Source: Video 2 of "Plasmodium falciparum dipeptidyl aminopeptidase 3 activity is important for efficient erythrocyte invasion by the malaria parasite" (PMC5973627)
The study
The authors tag, conditionally delete and complement DPAP3, a cysteine protease, in blood-stage parasites grown in human red blood cells, and test where it is located and what it does around egress (exit from the red blood cell) and invasion of new cells.

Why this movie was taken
It is the second of three replicates following tagged DPAP3 in living schizonts (late, multi-merozoite stage). Parasites express DPAP3 fused to mCherry (control line E7ctr, as stated for S1 Video). Synchronized, Percoll-enriched schizonts were held for 4–5 h with compound 2 (C2), a reversible inhibitor of protein kinase G that arrests them before egress, then washed and imaged at once. Left panel: DIC. Right panel: mCherry (red), same field; part of the red signal is hemozoin autofluorescence. DIC was taken every 5 s and mCherry every 25 s; imaging of S1 Video began 6 min after washout. The spacing of the 17 frames in this file is not stated and no clock is printed. Scale bar 10 µm.

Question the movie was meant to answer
Does the DPAP3-mCherry signal of a schizont change after C2 is removed, and if so, when relative to changes visible in DIC?

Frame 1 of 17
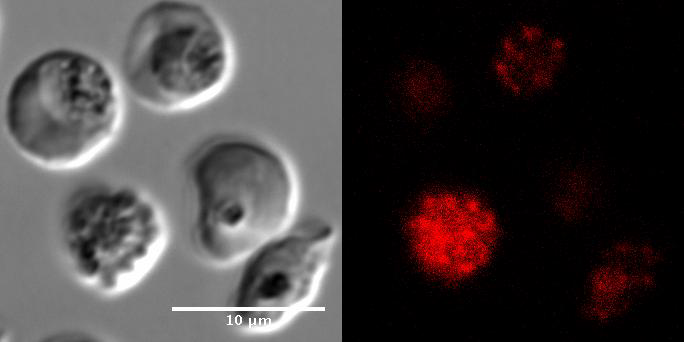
Each mature schizont is a set of daughter merozoites enclosed by two membranes, the parasitophorous vacuole membrane and, outside it, the host red cell membrane. In earlier work, activation of protein kinase G triggered discharge of the protease SUB1 into the vacuole, followed by vacuole breakdown, red cell permeabilisation and rupture. C2 holds parasites just before this cascade, so washing it out lets ripe schizonts proceed nearly together. The movie asks whether DPAP3-mCherry stays with the merozoites during that sequence or is lost, and at which step.

The most strongly labelled schizont is still intact: its merozoites form a tightly packed, scalloped mass that nearly fills the host cell, with little host cytoplasm distinguishable. DPAP3-mCherry covers this mass as brighter patches over a broad haze. The patches could be protein stored in merozoite organelles; the haze could be protein free in the vacuole or out-of-focus merozoites, and this view cannot separate them. Whether its vacuole membrane has already broken is also unclear.

The neighbour at the top has weaker, punctate signal, probably a schizont with less tagged protein. The remaining infected cells are fainter; two show a compact dark pigment body, so hemozoin may contribute to their signal. No cell has visibly ruptured.

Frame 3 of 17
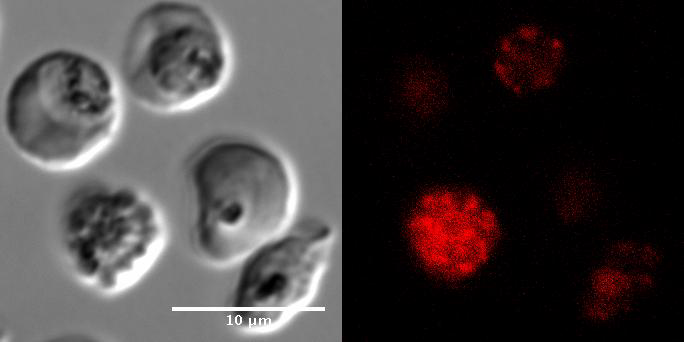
The ripe, strongly labelled schizont is still held together before rupture. Its merozoites keep the same packed, scalloped arrangement, and DPAP3-mCherry keeps its brightness and its mix of patches and haze. Whatever steps protein kinase G may already have restarted, they have not led to visible loss of the tagged protease, so this interval serves as the baseline for any later drop.

The two upper parasites are internally active: their dark granules rearrange from frame to frame while the surrounding host cell keeps its outline. This is probably hemozoin moving in the fluid of the digestive vacuole, as seen in other living blood stages, although changes in focus could add to it. In the top parasite the DPAP3-mCherry puncta stay largely in place around its edge while the granules shift, so those puncta are unlikely to be the moving pigment. Both parasites still sit beside distinct host cytoplasm, giving no sign of imminent egress.

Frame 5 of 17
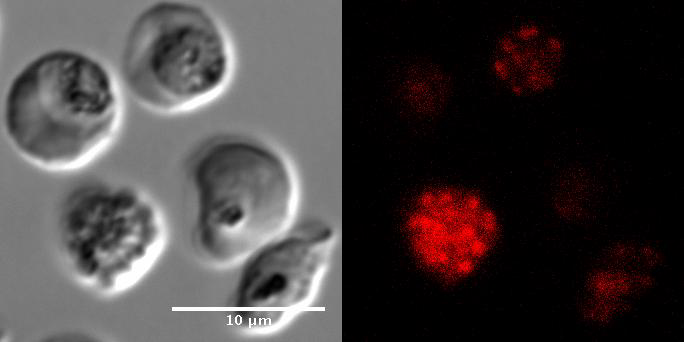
The strongly labelled schizont is still waiting to rupture, and it still holds its DPAP3-mCherry. Its merozoites keep the same scalloped packing, and overall brightness shows no clear drop, so there is still no sign of discharge. The labelled patches now stand out as rounder spots, several near the rim at roughly merozoite-scale spacing. That fits a concentrated store in each merozoite, probably a secretory organelle, but no organelle marker is present to confirm it. The spots sharpen in the top parasite too, which points to a small focus change rather than protein redistributing in one ripe cell. A haze remains between the spots, so a freely dissolved fraction is still possible.

In the two upper parasites the dark granules keep shuffling inside unchanged host outlines, and the pigment clump in the indented cell also changes shape slightly. This is consistent with crystals tumbling in fluid, independent of egress, and these hosts show no swelling or rupture.

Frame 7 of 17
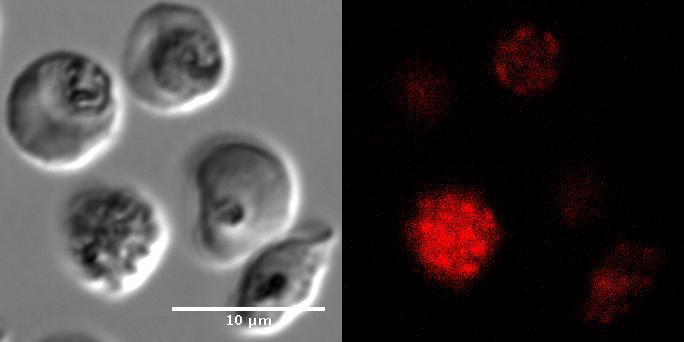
The ripe schizont remains unruptured and keeps its DPAP3-mCherry, but the signal is less clearly divided into spots. The discrete rim spots have softened into broader patches over a stronger-looking haze, with no clear loss of total brightness. Release from merozoite stores into the vacuole could look like this, since the protein would spread before escaping. However, the spots in the top parasite blur as well, and its host shows no sign of egress, so a small focus shift is the simpler explanation. DIC agrees: the merozoite mass still has its scalloped edge, only slightly less crisp. Only one new fluorescence image falls in this interval, so a lasting change cannot yet be told from a passing one.

In the two upper parasites the dark granules regroup into new curved arrangements within steady host outlines, again probably hemozoin tumbling in fluid. That motion continues without any accompanying swelling or rupture, so it still gives no clue to egress timing.

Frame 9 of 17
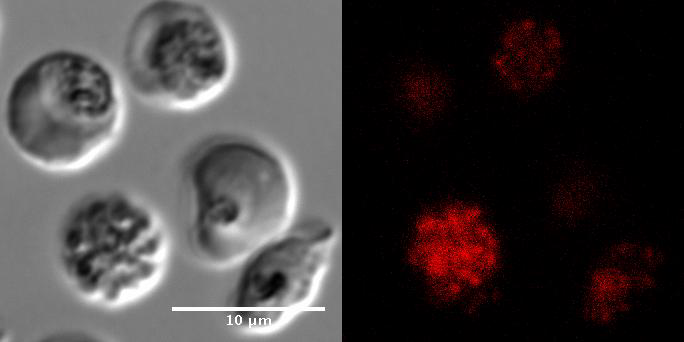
The ripe schizont has begun to reorganise: its merozoites loosen from one another within a rounder outline, while DPAP3-mCherry dims by about a fifth. Its merozoites now appear as separate bodies with clearer gaps but stay confined in DIC, so the host membrane has probably not opened widely. In other work, a sudden gain in merozoite visibility inside the cell marks vacuole membrane rupture [PMC8167364], and the red cell membrane becomes permeable at the same moment [PMC5500368]. That fits here, although neither membrane is labelled.

The tagged protease loses mainly haze, about a quarter of it and most from the centre, while the patches stand out as much as before. The neighbours change by about a tenth at most, so bleaching or a general focus shift is an inadequate explanation, though this cell's own movement could contribute. Early loss of soluble DPAP3 through a leaky host membrane is plausible. A few faint labelled spots sit at or just beyond the lower rim, so the fluorescence image may already catch the first opening. Loosening and dimming appear in the same step, so their order is unresolved.

The top cell also changes: its host outline gains a shallow notch, and dark bodies now fill the whole parasite. It may have turned or deformed, so some of these bodies may be merozoite contours rather than hemozoin. Its host remains intact.

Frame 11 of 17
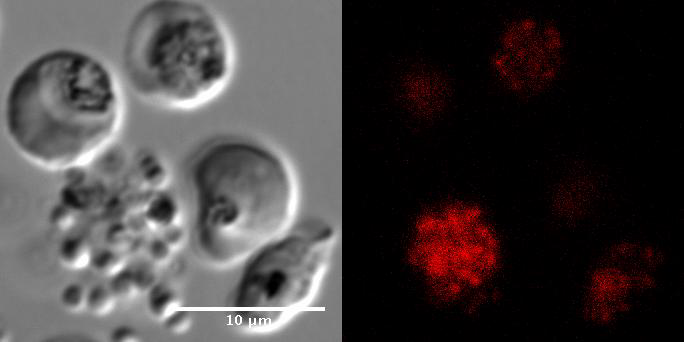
The ripe schizont ruptures, and its merozoites leave in two quick phases. They first spill out through one side, while the rest of the mass still holds its rounded outline. One recorded frame later the outline is gone and separate merozoites lie scattered around the former host cell. In earlier work, the red cell membrane ruptured at a single site, then curled and turned inside out, flinging the remaining merozoites outward [PMC5500368], after the protease SERA6 had led to cleavage of its spectrin skeleton [PMC8167364]. The one-sided start and the sudden dispersal fit that, although the membrane itself is not resolved. Two bodies darker than the merozoites now lie among them, probably residual bodies or fragments of one, rich in hemozoin.

DPAP3-mCherry cannot be followed through the burst: the displayed image is held over unchanged and still shows the compact mass. It does place the earlier partial dimming before the merozoites scatter, while nearly all of them were still together. Because faint spots already lay at the rim in that image, it cannot show whether the dimming came before the first opening of the host membrane.

The neighbours remain intact, so egress is timed within each cell.

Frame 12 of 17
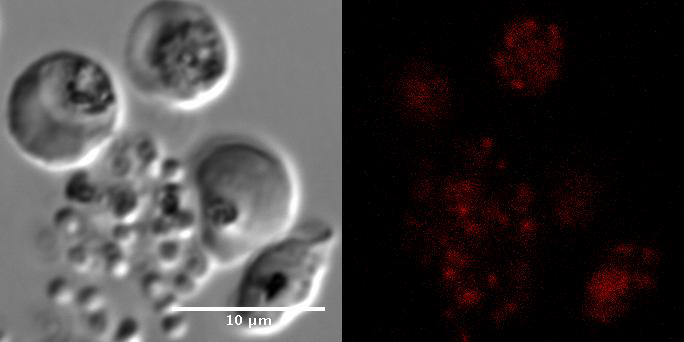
The freed merozoites drift farther apart, and the first fluorescence image to catch them shows most of the concentrated DPAP3-mCherry gone. In place of the bright mass are weak, scattered spots, many about merozoite-sized or smaller, and their summed signal is a little over half that of the last compact image and about two-fifths of the early level. Neighbouring schizonts do not dim, so bleaching or lower illumination cannot explain the drop. Rupture probably let protein dissolved in the vacuole or host cytoplasm dilute into the medium, although spreading merozoites also leave the focal plane, which exaggerates the loss.

The loss therefore comes in at least two steps: about a fifth as the merozoites loosened, then a larger share across rupture. Whether this larger step began before the host membrane opened cannot be resolved.

The remaining spots suggest that some merozoites keep a small store of the protease, although spots and moving merozoites cannot yet be matched one to one. In another tagged line, DPAP3 was found both in the medium after egress and in free merozoites [PMC5839547]. The broadest patch lies over a blurred clump rather than over the two darkest, probably hemozoin-rich bodies, so overlapping merozoites are its likelier source. No invasion is visible, and the neighbouring hosts remain intact.

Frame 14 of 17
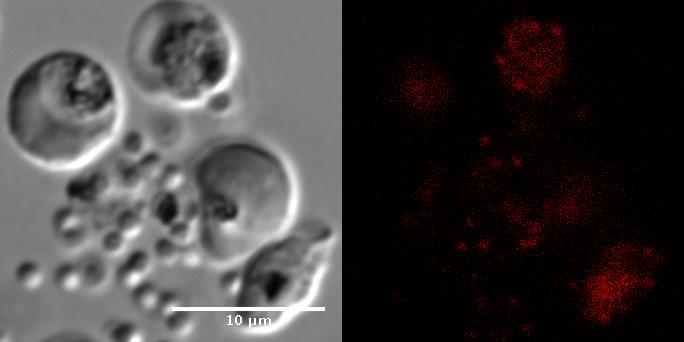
The freed merozoites continue to spread, and the DPAP3-mCherry seen among them falls again, by about two-fifths. Only sparse, weak spots remain, while the top schizont does not dim and the lower-right cell becomes about a third brighter, so general bleaching is unlikely. Much of this further drop could come from merozoites drifting out of focus and protein diluting into the medium. Continued secretion from merozoite stores is possible, but individual merozoites cannot be followed between the two fluorescence images. Spots now fall on merozoites somewhat more often than chance would give, yet many merozoites visible in DIC lack a clear one, so any protein they retain is small or below detection.

The two darkest bodies, probably hemozoin-rich residual material, persist. The one beside the indented cell carries signal about as strong as the merozoite spots, so hemozoin autofluorescence or attached merozoites may contribute there; the other is weaker. The broader patch seen earlier has gone, as expected if it was a cluster of merozoites that separated.

The rise in the lower-right and indented cells could be a focus change or released protein binding to them, which this view cannot separate.

One merozoite now rests against the top host cell, without a DPAP3-mCherry spot at its position. The host surface shows no deformation, so this may be passive contact; no invasion is visible.

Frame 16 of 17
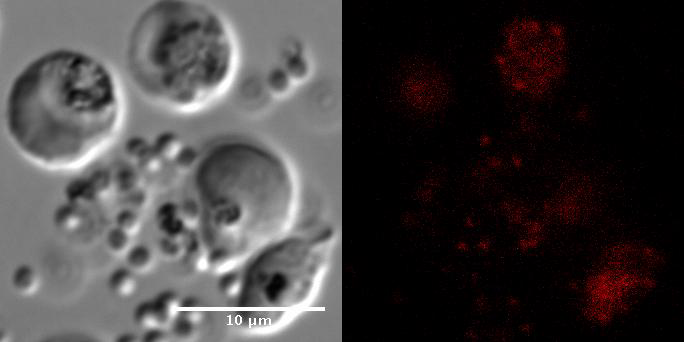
The freed merozoites are still dispersing and touching nearby red cells, but none visibly invades. The one that rested against the top host has left without denting it, so that contact was brief and probably passive. A small group of merozoites then comes into focus beside the same host, apparently drifting in from another depth. Merozoites have no flagella and do not swim freely, so fluid flow and Brownian motion probably account for most of this movement, although gliding on a surface cannot be excluded. Another merozoite stays beside the lower-right infected cell throughout, which could be weak adhesion, again without visible deformation. A further merozoite now overlaps the lower rim of the indented cell; the rim looks interrupted there, but whether the merozoite indents the host or only lies over it cannot be told.

The dark body near the indented cell changes from a compact oval to a lobed chain, consistent with a hemozoin-rich residual body turning or loosening.

DPAP3-mCherry provides no new evidence here because the displayed image is held over unchanged; its spots can no longer be matched to individual merozoites. The neighbouring hosts remain unruptured.

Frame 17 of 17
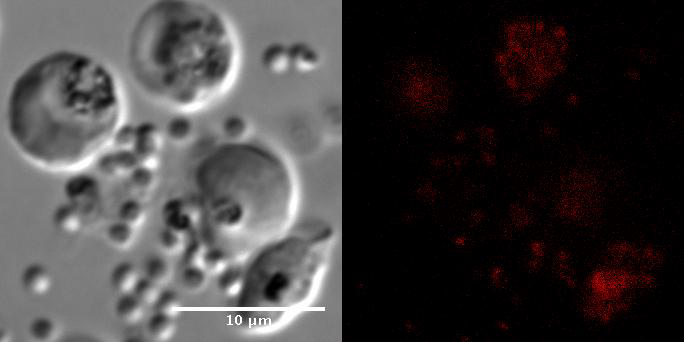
The freed merozoites keep a little of their DPAP3-mCherry after egress. Weak spots now coincide with several merozoites in DIC, more often than chance would give, including those beside the upper-left host, those below the indented cell and one beside the lower-right cell. Individual spots are about as bright as in the last fluorescence image, while the summed signal outside the intact cells has fallen by only about another fifth, as haze thins and merozoites spread. That favours dispersal and focus over sustained secretion from each merozoite. The retained protein may sit in a secretory organelle: in another tagged line DPAP3 gave apical puncta in schizonts and persisted in free merozoites [PMC5839547]. Uptake or surface binding of released protein cannot be excluded.

The two darkest bodies still carry signal, and the one beside the indented cell is nearly as strong as a typical merozoite spot, so hemozoin or attached merozoites may account for part of what remains. A merozoite still overlaps the lower rim of the indented cell, and others drift, without visible invasion.

Neighbouring schizonts remain intact and labelled, and the lower-right cell has dimmed partly back toward its earlier level. The major loss thus belongs to the cell that ruptured, consistent with release of a soluble pool around egress, but these frames cannot establish whether release preceded membrane opening.

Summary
A mature *P. falciparum* schizont encloses merozoites within a vacuole membrane and the host red cell membrane. C2 washout restores protein kinase G activity, which in other work starts the proteolytic cascade that opens both membranes. Here the ripe schizont stayed packed and strongly labelled through frame 7, with DPAP3-mCherry in patches over haze. By frame 9 its merozoites had loosened within a rounder outline, probably because the vacuole membrane had broken down, and about a fifth of the signal, mainly haze, had gone. Merozoites spilled out on one side (frame 10) and scattered by frame 11. In the first fluorescence image after rupture (frame 12) about two-fifths of the early signal remained, and by frames 14–17 about a quarter to a fifth, as weak spots, several on merozoites. The neighbours stayed intact, so egress is timed cell by cell, and no invasion was visible.

Frame spacing is unstated. Fluorescence updates at frames 2, 4, 7, 9, 12, 14 and 17, set against the 25 s interval, imply roughly 10 s per frame. On that basis, loosening to dispersal took about 20 s, and the recording continued for about a minute after rupture.

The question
Partly answered. DPAP3-mCherry does change: it is steady to within a few per cent through frame 7, then falls in steps while neighbours remain labelled, which argues against bleaching. The first drop, about a fifth, coincides with the loosening seen in DIC at frame 9, while nearly all merozoites were still held together; it removes haze more than patches, as loss of a soluble pool would. The largest drop comes across rupture, between that image and frame 12, and dispersal exaggerates it. Release at or near vacuole breakdown is therefore supported. It is not proven to precede host membrane opening, because faint spots already lie at or just beyond the rim in the frame 9 image and fluorescence is sampled only every 25 s. In the third replicate (S3 Video) a loosened but still confined schizont also dims partially, but a neighbour dims almost as much in the same step, so focus remains a concern. Only one schizont ruptured here.

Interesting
1. Some merozoites carry weak DPAP3-mCherry spots after egress (frames 14 and 17). They may keep an organelle store for invasion, or bind released protein. Another tagged line also found DPAP3 both in the medium after egress and in free merozoites [PMC5839547]. I am fairly confident of the spots, but not of their location. Z-stacks with organelle markers, plus protease treatment of freed merozoites, would separate these options.

2. Two dark, probably hemozoin-rich bodies lie among the released merozoites (frames 11 to 17). One schizont usually leaves one residual body, so the host may have held two parasites, or one body may have split. Double infection would also help explain the strong signal. Confidence is low; vacuole-membrane and DNA labelling before egress, with merozoite counts, would test it.

3. The lower-right cell is about a third brighter, and the indented cell's interior about half brighter, in frame 14 than in frame 12; the lower-right cell then partly falls back by frame 17. The upper-left cell does not brighten. Released DPAP3 might bind nearby cells, or focus may have shifted, since the top schizont also rises briefly. Confidence is low. Z-stack quantification, and adding tagged egress supernatant to unlabelled infected and uninfected cells, would tell.

